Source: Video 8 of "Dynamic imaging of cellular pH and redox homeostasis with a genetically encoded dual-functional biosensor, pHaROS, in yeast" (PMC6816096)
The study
The authors build a probe, pHaROS, that joins iLOV (redox-sensitive) to mBeRFP (pH-sensitive), and use it to follow pH and redox potential in living cells.

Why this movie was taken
It is one of a series following single budding yeast (Saccharomyces cerevisiae, strain BY4741) under normal conditions, without added oxidant. The probe carries a nuclear localization sequence (NLS-pHaROS), so the signal should mark the nucleus. Colour is a pseudocolour ratio, not brightness: in the redox (Eh) videos it is iLOV at 488 nm over maximal mBeRFP at 561 nm, scale -310 to -250 (presumably mV); in the pH videos it is mBeRFP 561/488, scale 5.0 to >7.4. Yellow outlines are not explained but appear to trace cells. Single panel, spinning disc confocal, one frame every 5 min, clock printed in minutes, 0 to 300 min. No scale bar seen in the two frames checked.

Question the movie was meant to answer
How do the nuclear signal and its ratio behave over time in this cell, and how far does it progress through budding and division?

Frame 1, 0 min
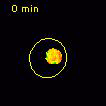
This is a single budding yeast cell carrying NLS-pHaROS, which importins should carry through the nuclear pores so that it reports the chemistry of the nucleoplasm. Its iLOV part responds to redox potential and its mBeRFP part to pH. Protons and small thiols such as glutathione can cross nuclear pores, so nuclear readings would be expected to follow the cytosol fairly closely, set by metabolism, NADPH supply and proton pumping. With no oxidant added, the experiment asks how steady that balance stays as the cell grows, buds and divides. Yeast keep the nuclear envelope intact through mitosis, so the probe should remain enclosed while the nucleus stretches through the bud neck and splits.

The cell now appears unbudded, with one round outline and one compact nucleus about two-fifths of the cell's width, which fits G1, though a quiescent cell would look the same and the traced outline could miss a tiny bud. The nucleus looks off-centre, but a paired recording of the same cell in the other ratio puts it on the opposite side of centre, so the tracing is not registered well enough to infer a vacuole pushing it aside. Its ratio is mostly uniform and, on a conventional scale, upper-middle in range. The lower patches at its rim are probably noise where signal is weak. The series lists pH before redox for each cell, so this is probably the redox version, in which a higher ratio means a more oxidized nucleoplasm; the frame itself cannot prove it.

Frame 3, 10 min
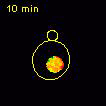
The cell has committed to a new division cycle, which argues against the quiescence I left open earlier: a small bud is outlined by 5 min and widens from about a fifth to over a quarter of the mother's diameter by 10 min. In budding yeast generally, G1 cyclin–Cdk1 activity triggers this step. Cdc42 then polarizes actin cables so that secretory vesicles deliver membrane and wall enzymes to one site. A bud this size in 5 min is quick, so a smaller one may have been missed at 0 min.

The nucleus stays single and in the mother. Between 5 and 10 min it shifts away from the bud relative to the traced outline, but in the paired recording the outline is moved part of the way with it. Displacement of the whole cell under a lagging outline therefore explains at least part of the shift, and directed nuclear movement is not shown.

The nuclear ratio rises at 5 min and partly falls back, so no sustained change is shown. Its side-to-side difference is probably channel misalignment: the paired ratio shows sharp crescents at the nuclear edge at both times, and small solutes should equilibrate rapidly across the nucleoplasm.

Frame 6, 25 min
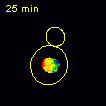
The cell is now putting most of its growth into the bud: the bud widens steadily from just over a quarter to about half of the mother's diameter in 15 min. If near-spherical, that is roughly a five-fold gain in bud volume. The mother's outline is the same tracing reused, so it cannot show whether she grows. In budding yeast generally, the mother supplies secretory vesicles along actin cables, and mitotic Clb–Cdk1 later spreads delivery from the tip over the whole bud. The round outline fits that spread but cannot prove it.

The nucleus stays single and compact in the mother, so division has not begun. Its apparent return toward the bud neck by 15–20 min comes largely from the outline being repositioned around it; in the paired recording its distance from the neck hardly changes. A pull by cytoplasmic microtubules is therefore not shown.

The ratio's side-to-side difference abruptly reverses at 25 min. Probe and small solutes should mix across the nucleoplasm within seconds, and the paired ratio shows a sharp crescent of its own at the same moment, so nuclear motion between channel exposures is likelier than a real redox or pH gradient.

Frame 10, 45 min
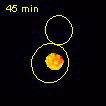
The cell is still feeding growth into its daughter and has not yet divided its nucleus. The bud widens steadily from half to about three-quarters of the mother's diameter, roughly a three-fold volume gain if near-spherical; the mother's reused outline cannot report her own growth. The bud remains round, consistent with secretion over its whole surface.

The nucleus edges toward the neck, cutting the gap from almost a third to about a quarter of the mother's diameter, and a smaller approach appears in the paired recording. It stays compact and does not enter the bud. The cell is therefore still before anaphase nuclear elongation. In budding yeast at this bud size, DNA is usually replicated and a short spindle assembled inside the intact envelope; neither is labelled here.

The ratio gradient of 25 min is gone by 30 min, returns with opposite polarity at 35 min and mostly fades afterwards, further evidence against a stable chemical gradient. The nuclear average stays upper-middle in range, so rapid bud growth brings no clear sustained redox or pH shift.

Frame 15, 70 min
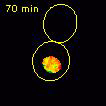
The cell keeps enlarging its daughter while nuclear division lags behind. The bud roughly doubles in estimated volume, reaching about nine-tenths of the mother's width and almost its length. Yet the bud contains no nuclear signal, and the mother's nucleus has not shrunk as it would if half had already moved out of view; its profile is slightly larger than it was at bud emergence.

From 55 min the nucleus appears to retreat from the neck, but the paired recording shows the same displacement with the cell outline moving along and no growing gap. The whole cell probably shifted while the tracing here was held, so loss of anchoring is not shown. The nucleus's slight elongation points across the mother-bud axis, so it is not a clear start of anaphase. In a normally dividing cell of the same series the nucleus enters the bud at about 70 min, with a bud much smaller than this one, so mitosis may be delayed, perhaps by a spindle checkpoint or light stress.

The nuclear ratio rises across most of the nucleus at 50 min and returns to baseline by 65 min. The paired ratio drops at 50 min. A dip in the mBeRFP signal, which enters the two ratios on opposite sides, would do both, so a brief oxidation is possible but not secure.

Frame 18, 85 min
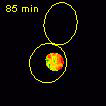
The cell has nearly stopped enlarging its daughter, yet still has not divided its nucleus. Between 70 and 75 min the bud lengthens by about 8%, becoming slightly longer than the mother. The outlines then stay the same, although reused tracings would also hide slow growth.

The nucleus becomes rounder again by 75 min, so its earlier elongation was not the start of anaphase. It neither shrinks nor enters the bud. The gap to the neck narrows, but mostly because the outline is repositioned at 75 min; afterwards the nucleus itself drifts only slightly. Pulling by microtubules and dynein is therefore not shown. The nucleus stays undivided about 80 min after the bud appeared, past the 70 min at which a normally dividing cell of this series sends its nucleus into the bud, so a mitotic delay is more plausible.

The nuclear ratio falls sharply over part of the nucleus at 80 min and largely recovers by 85 min, while the paired ratio rises at 80 min. A uniform nucleoplasmic redox or pH change should not be this patchy, and opposite excursions fit a momentary change in the shared mBeRFP signal or motion between exposures. Short spikes like this one and that at 50 min are weak evidence of chemistry.

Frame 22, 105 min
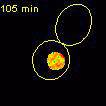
The cell remains stalled before nuclear division, now about 100 min after its bud appeared. The nucleus is still round, undivided and about the same size in the mother, with no signal in the bud. A normally dividing cell of the same series moves its nucleus into the bud about 70 min after bud emergence and has two separate nuclei 5 min later, so this strengthens the case for a delay, whether from a checkpoint, light stress or slow growth.

The nucleus comes slightly nearer the neck at 95 min and then moves back without stretching through, but the paired recording shows no change in the gap, so active pulling is not established. By 105 min the traced bud has swung roughly 13–15° around the mother. The nucleus itself moves hardly at all at that step, and the paired tracing swings less, so part of the turn is probably redrawing. The bud remains attached and shows no clear further growth.

The ratio dips at 90 min, rises across the nucleus at 95 min and settles by 105 min. A brief redox change is possible, but intensity, motion or focus could explain it; no lasting shift accompanies the delay.

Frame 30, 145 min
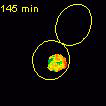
The cell stays stalled before nuclear division, now about 140 min after its bud appeared, so slow growth alone explains this less well than a sustained arrest. The nucleus is undivided and no smaller in the mother, and the bud shows no nuclear signal. The cell outlines are identical throughout, so they say little about growth.

Relative to this fixed outline the nucleus moves away from the neck, to nearly a third of the mother's diameter by 120–125 min. The paired recording shows a similar displacement, but at 120 min its outline moves with the nucleus, so the whole cell may have shifted instead. The nucleus also stretches to about 1.2 times its width, roughly toward the neck, and is compact again by 140 min; a weaker stretch appears in the paired recording. A short spindle pulled by microtubules, or vacuole pressure, could deform it; sustained anaphase did not follow.

The ratio drops across most of the nucleus at 110 min, recovers by 115–120 min, drops again at 140 min and partly returns by 145 min. With little displacement at 110 min, motion alone explains that drop poorly. The paired ratio rises at 110 min, however, as a brief gain in the shared mBeRFP signal would produce, so brief reduction is possible but not secure, and speckling suggests weak signal or focus loss.

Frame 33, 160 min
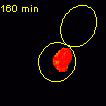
The nucleus, still undivided, stretches along the mother-bud axis as its ratio climbs steeply. By 150 min it is about 1.5 times as long as wide, and it remains elongated at 160 min; the same stretch appears in the paired recording, so it is a real change of shape. Dynein pulling on microtubules, or a lengthening spindle, could do this. On this tracing the gap to the neck also falls, from almost a third to about a tenth of the mother's diameter by 160 min, but the paired tracing, which moves with the cell, keeps it near a quarter, so close contact with the neck is not secure. The bud still has no nuclear signal, so anaphase may be beginning but is not shown. The nuclear profile also enlarges, less strongly in the paired recording, suggesting swelling or better focus.

The ratio rises unevenly by 150 min, then stays near the top of the scale across nearly the whole nucleus. Because it persists and evens out while the nucleus moves both ways, misalignment explains it poorly. If this is the redox version, the nucleoplasm has probably become more oxidized, perhaps through accumulated light stress or altered metabolism, though brighter iLOV signal or focus could contribute. The paired ratio makes no matching sustained change. Saturation hides the full extent.

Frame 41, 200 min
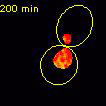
The nucleus has finally entered the bud, about 190 min after the bud appeared, so the long arrest is ending. In a normally dividing cell of this series entry takes about 70 min. The nucleus first rounds up somewhat and sits farther from the traced neck by 175 min, though part of that retreat is whole-cell shift, so the stretch at 160 min did not start division. It is elongated again by 185 min. At 195 min a small nuclear lobe lies just inside the bud (a faint speck is there at 190 min in the paired recording), and by 200 min its area has grown two- to threefold while the mother's portion tapers to the neck. The two parts are probably joined by an isthmus too thin to see. Spindle elongation in anaphase or dynein pulling could drive this; with chromosomes unlabelled and most of the nucleus still in the mother, segregation is not shown.

The ratio falls until about 180 min, then climbs during entry. The high state at 160 min was therefore transient, and irreversible fluorophore loss explains it poorly. The bud lobe reads higher than the mother here but lower in the paired ratio at 200 min, as weak mBeRFP signal in a tiny lobe would give, so a real chemical difference is doubtful.

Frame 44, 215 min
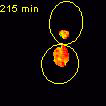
The nucleus stays partly in the bud, but its transfer has slowed. The bud portion moves deeper by 205–210 min, then holds, and its area is little changed; it remains about a quarter of the mother portion's. The mother's portion stays at the neck, tapering by 210 min and elongated at 215 min, modestly smaller than before. Anaphase spindle elongation would normally carry the two masses toward opposite cell ends. Here the mother portion stays near the neck, so division may be incomplete or the spindle mispositioned, although focus could understate the bud portion. The gap cannot show whether the envelope has separated, because a thin bridge could be invisible.

The traced bud swings about 13° around the mother, but the line joining the two nuclear portions turns only about 4°. Most of the swing may therefore be redrawing rather than rotation of the pair; mother and bud remain in contact.

The ratio falls in both portions by 210 min, then partly recovers, more strongly in the mother. The shared fall fits brief reduction, if this is the redox version, or a common imaging change. The bud's earlier higher ratio has vanished, so a lasting chemical difference looks unlikely.

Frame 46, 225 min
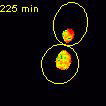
The nucleus is pulling apart more clearly, which favours a real, if late, anaphase. The mother's portion withdraws from the neck over both 5 min steps, opening a gap of about an eighth of the mother's diameter. The bud's portion holds its size to 220 min, then nearly doubles in area by 225 min, to over half the mother portion's. A lengthening spindle probably drives the separation. The mother's portion shrinks too little to account for all the gain, so part of it may be tilt or focus, and my concern at 215 min about a mispositioned spindle weakens. Both portions still taper toward the neck, as if joined by an unseen thin bridge, so complete envelope division is not shown. The bud swings another 7° or so, still attached.

The ratio falls steadily in the mother's portion, consistent with reduction or acidification, depending on the video. The bud portion's strong side-to-side difference more likely reflects motion between exposures than chemistry.

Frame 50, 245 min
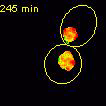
The two nuclear portions have stopped moving apart, so the division that looked like anaphase at 225 min is now stalled at an unusually short separation. Their centres stay about two-thirds of a mother diameter apart, and neither heads for the far end of its cell. In a normally dividing cell of the same series the two nuclei lie nearly a mother length apart within 5 min of entry. The mother's portion seems to withdraw from the neck at 230 min and return, but the outline is repositioned at those steps while the nucleus hardly moves, so that excursion is not secure. The bud's portion gains about two-fifths in area, mostly by 235 min, without clear shrinkage of the mother's, and a similar gain appears in the paired recording; transfer or tilt could explain it. A full spindle extension and recoil between exposures is possible; an unseen thin bridge may persist.

By 235 min the bud tilts while its contact on the mother stays nearly fixed, perhaps flexing at the neck, though outline retracing could contribute; cell separation is not shown.

Both portions' ratios rise from 235 min, approach the top of the scale at 240 min and partly fall by 245 min, more so in the mother. Their shared timing fits a cell-wide oxidation, if this is the redox version, or a common imaging change.

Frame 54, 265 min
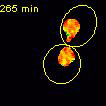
The nucleus has resumed moving into the bud as one connected body pinched at the neck, so division at 245 min was unfinished rather than complete. Here the two portions look like halves of an hourglass, and in the paired recording of the same cell nuclear signal runs through the neck at 250 and 265 min. The mother's portion comes back to the neck, closing most of its gap by 255 min, while the bud's portion enlarges to nearly the mother's size by 260 min. At 265 min the bulk of the bud portion has moved deeper, trailing a narrow tail toward the neck. A lengthening spindle or dynein pulling could draw it inward, with the tail as stretched nuclear envelope. Chromosome separation is not visible.

Both ratios climb sharply at 255 min, nearly saturate the scale at 260 min and fall together by 265 min. This fits a brief oxidation shared by mother and bud, if this is the redox version. However, both nuclear profiles look larger during the high readings, which the paired recording does not show to the same extent, so brighter iLOV signal is probably widening the detected area. The paired ratio drops at 255 min and is back by 260 min, so part of the rise may come from a dip in the shared mBeRFP signal.

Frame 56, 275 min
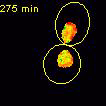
The nucleus still spans mother and bud, and the deeper entry at 265 min was not a final separation. The paired recording shows signal continuing through the neck at 270 min. Until then the mother's portion stays at the neck and the bud's keeps its narrow tail. By 275 min the bud's portion has dropped back to the neck and lost most of that tail, while the mother's lies about an eighth of the mother's diameter from it. Their spacing stays near 0.7 mother diameters, as expected of two lobes held by one envelope or spindle. The shift toward the mother is partly shared by the cell outline in the paired recording, so movement of the whole cell explains some of it and active pulling by dynein is not established. The traced bud also swings back by about 9°, which could carry its portion along or reflect redrawing.

Both ratios rise at 270 min and fall by 275 min, most clearly in the mother. Both profiles together are slightly smaller during this rise, so high readings do not always go with larger nuclei. A shared brief oxidation, if this is the redox version, remains possible, as do common imaging changes.

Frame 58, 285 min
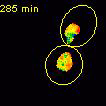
The nuclear portions are pulling apart again while still connected, so the slide at 275 min did not lead to retreat from the bud. Their centres separate gradually from about 0.7 to 0.8 mother diameters, with both contributing: the mother's portion drifts toward its own cell centre and the bud's shifts slightly deeper, narrowing to a wedge by 280 min and a rounded head with a tail by 285 min. A lengthening spindle, or dynein pulling from both cortices, would do this. The tail points at the neck and the mother's portion tapers toward it. In the paired recording these tapers meet through the neck at 280 min, so the envelope is probably one drawn-out tube; at 285 min no bridge is resolved in either recording. The bud also swings by roughly 6°, still attached.

The mother's ratio changes only modestly, while the tail's falls sharply by 285 min as the head stays high. A continuous nucleoplasm should mix within seconds, so thin, weak or out-of-focus signal, or motion between exposures, explains this better than local reduction or acidification. Unlike the earlier shared rises, this is not a response of both portions.

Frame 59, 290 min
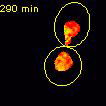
The nucleus remains drawn out between mother and bud, and the bud's portion now stretches into a rounded head with a narrow, nearly parallel-sided stalk that reaches the neck. Its head shifts slightly deeper, while the mother's portion keeps its distance and tapers toward the same point. Centre spacing edges up only slightly, staying a little over 0.8 mother diameters. This shape is what an elongating anaphase spindle, or dynein pulling from the bud cortex, would make of a closed envelope, and it fits the connection seen at 280 min in the paired recording, although neither recording resolves a bridge on the mother's side now. The bud outline swings about 8° while its nuclear portion barely follows, so the bud may have pivoted around it, or the outline was retraced.

The ratio rises in both portions, nearly saturating in the bud's head. The stalk recovers from its low reading, further evidence against a local chemical difference at 285 min. A shared brief oxidation is possible if this is the redox version, but the paired ratio falls at the same time in the mother's portion and the broader nuclear profile seen here is absent there, so a change in channel brightness probably contributes.

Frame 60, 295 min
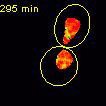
The nucleus is still a single connected body stretched through the neck, and it is not lengthening further. In the paired recording its signal runs unbroken from mother to bud; here the mother's portion points at the neck and the bud's stalk, now a broader wedge, ends just short of it, probably because the thin isthmus falls below detection. Centre spacing stays just over 0.8 mother diameters, so the lengthening of the last two notes has paused.

Both portions move together toward the bud by a few hundredths to a tenth of a mother diameter. Two lobes held by one envelope would move together, but the outline in the paired recording moves the same way, so displacement of the whole cell could account for it and a pull by dynein is not shown. The mother's outline also swings about 6° without carrying its nuclear portion along, so retracing could contribute.

The ratio rises further in the mother's portion and stays near saturation in the bud's, consistent with a shared oxidation if this is the redox version. The paired ratio is high now too, so the simple opposite swing seen at 290 min does not hold here. The low stalk patch is probably an imaging mismatch, since nucleoplasm should mix.

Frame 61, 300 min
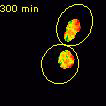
The cell ends the recording with its nucleus apparently still spanning mother and bud, so nuclear division has not finished about 105 min after entry began. In the paired recording of the same cell, signal continues through the neck at 300 min, although blur could join two closely apposed lobes. Here the two portions barely move relative to each other, keeping their centres about 0.8 mother diameters apart, so spindle extension remains paused. The mother's portion loses its point and becomes rounder, while the bud's wedge shortens into a blunt, two-lobed body. Taken alone, that rounding might suggest a severed envelope, but with signal persisting in the neck it more likely means the isthmus has dropped below detection in this ratio. The wider gap to the mother's side of the neck comes largely from her outline shifting. Mother and bud remain in contact. A checkpoint, chromosomes caught in the neck or failed spindle elongation could all leave the nucleus in this state; none is labelled.

The ratio falls in both portions to the upper-middle range, so the shared rise was transient. Return to a more reduced state, if this is the redox version, or a common imaging change fits. Both portions read higher on the same side, which points to channel misalignment rather than chemical gradients.

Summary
A budding yeast cell grows its daughter by polarized secretion, delays nuclear entry for hours, then fails to finish dividing its nucleus within the recording. NLS-pHaROS marks that nucleus and here probably reports redox potential; a paired recording shows the same cell in the other ratio. The cell appears unbudded at 0 min and has a bud by 5 min. The bud reaches about the mother's size by 70–75 min; reused outlines say little about later growth. The nucleus stays whole in the mother while its profile grows by about two-fifths, and it stretches along the mother-bud axis from 150 min. Nuclear signal enters the bud at 195 min here (a speck at 190 min in the paired recording). The two portions become similar in size by 260 min and drift to about 0.8 mother diameters apart. The paired recording shows signal through the neck at 250, 265, 270, 280, 295 and 300 min, so the nucleus is probably still continuous at the end. Microtubule and dynein forces, and probably a late spindle elongation, could drive this, but neither is labelled. The ratio fluctuates, with highs around 155–160, 195–205, 240, 255–260 and 290–295 min, yet returns near its starting range.

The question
The movie answers the progress part fairly well. It shows budding (5 min), an undivided nucleus beside a full-sized bud (85 min), late entry (195–200 min) and nuclear signal on both sides of the neck (275 and 300 min). With the paired recording, it fits the authors' listing of a cell that cannot finish mitosis. A normally dividing cell in the series takes about 70 min to nuclear entry and 5 min more to separate its nuclei. Chromosome segregation, cytokinesis and cell separation are not shown. The ratio averages somewhat higher after 150 min but ends near its starting level. Mother and bud portions change together, fitting a shared nucleoplasm or a common imaging change. Rises would mean oxidation if this is the redox version, as the file order suggests. Several brief spikes (50, 80, 110, 255 and 290 min) go the opposite way in the paired ratio, as a change in the shared mBeRFP signal would do, so their chemical meaning stays open.

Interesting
1. The nucleus enters about two hours after the bud nears full size. I am confident of the delay in visible entry, but not its cause: a checkpoint, light damage or a positioning fault. Test by reducing light dose, labelling spindle and chromosomes, and comparing *mad2*Δ and *rad9*Δ cells.

2. The nucleus seems to hang in the neck for about 105 min as two connected lobes, where a normal cell separates them within 5 min. I am moderately sure, since optical blur could join close lobes and this ratio alone misses the bridge. Unresolved chromosomes or a weak spindle could hold it there. Test with membrane, histone and tubulin markers, and by photobleaching one lobe to see whether the other dims.

3. The ratio and the detected nuclear area rise and fall together, frame by frame, far more than in the paired recording. Some high readings probably reflect iLOV brightness or focus rather than redox state. I am fairly confident of the link, less of its cause. Apparent nuclear wandering between 55 and 145 min is likewise unsafe, because the paired tracing often moves with the nucleus. Test with z-stacks, separate channels, a cell-edge marker, many cells, and redox-dead or pH-insensitive controls.

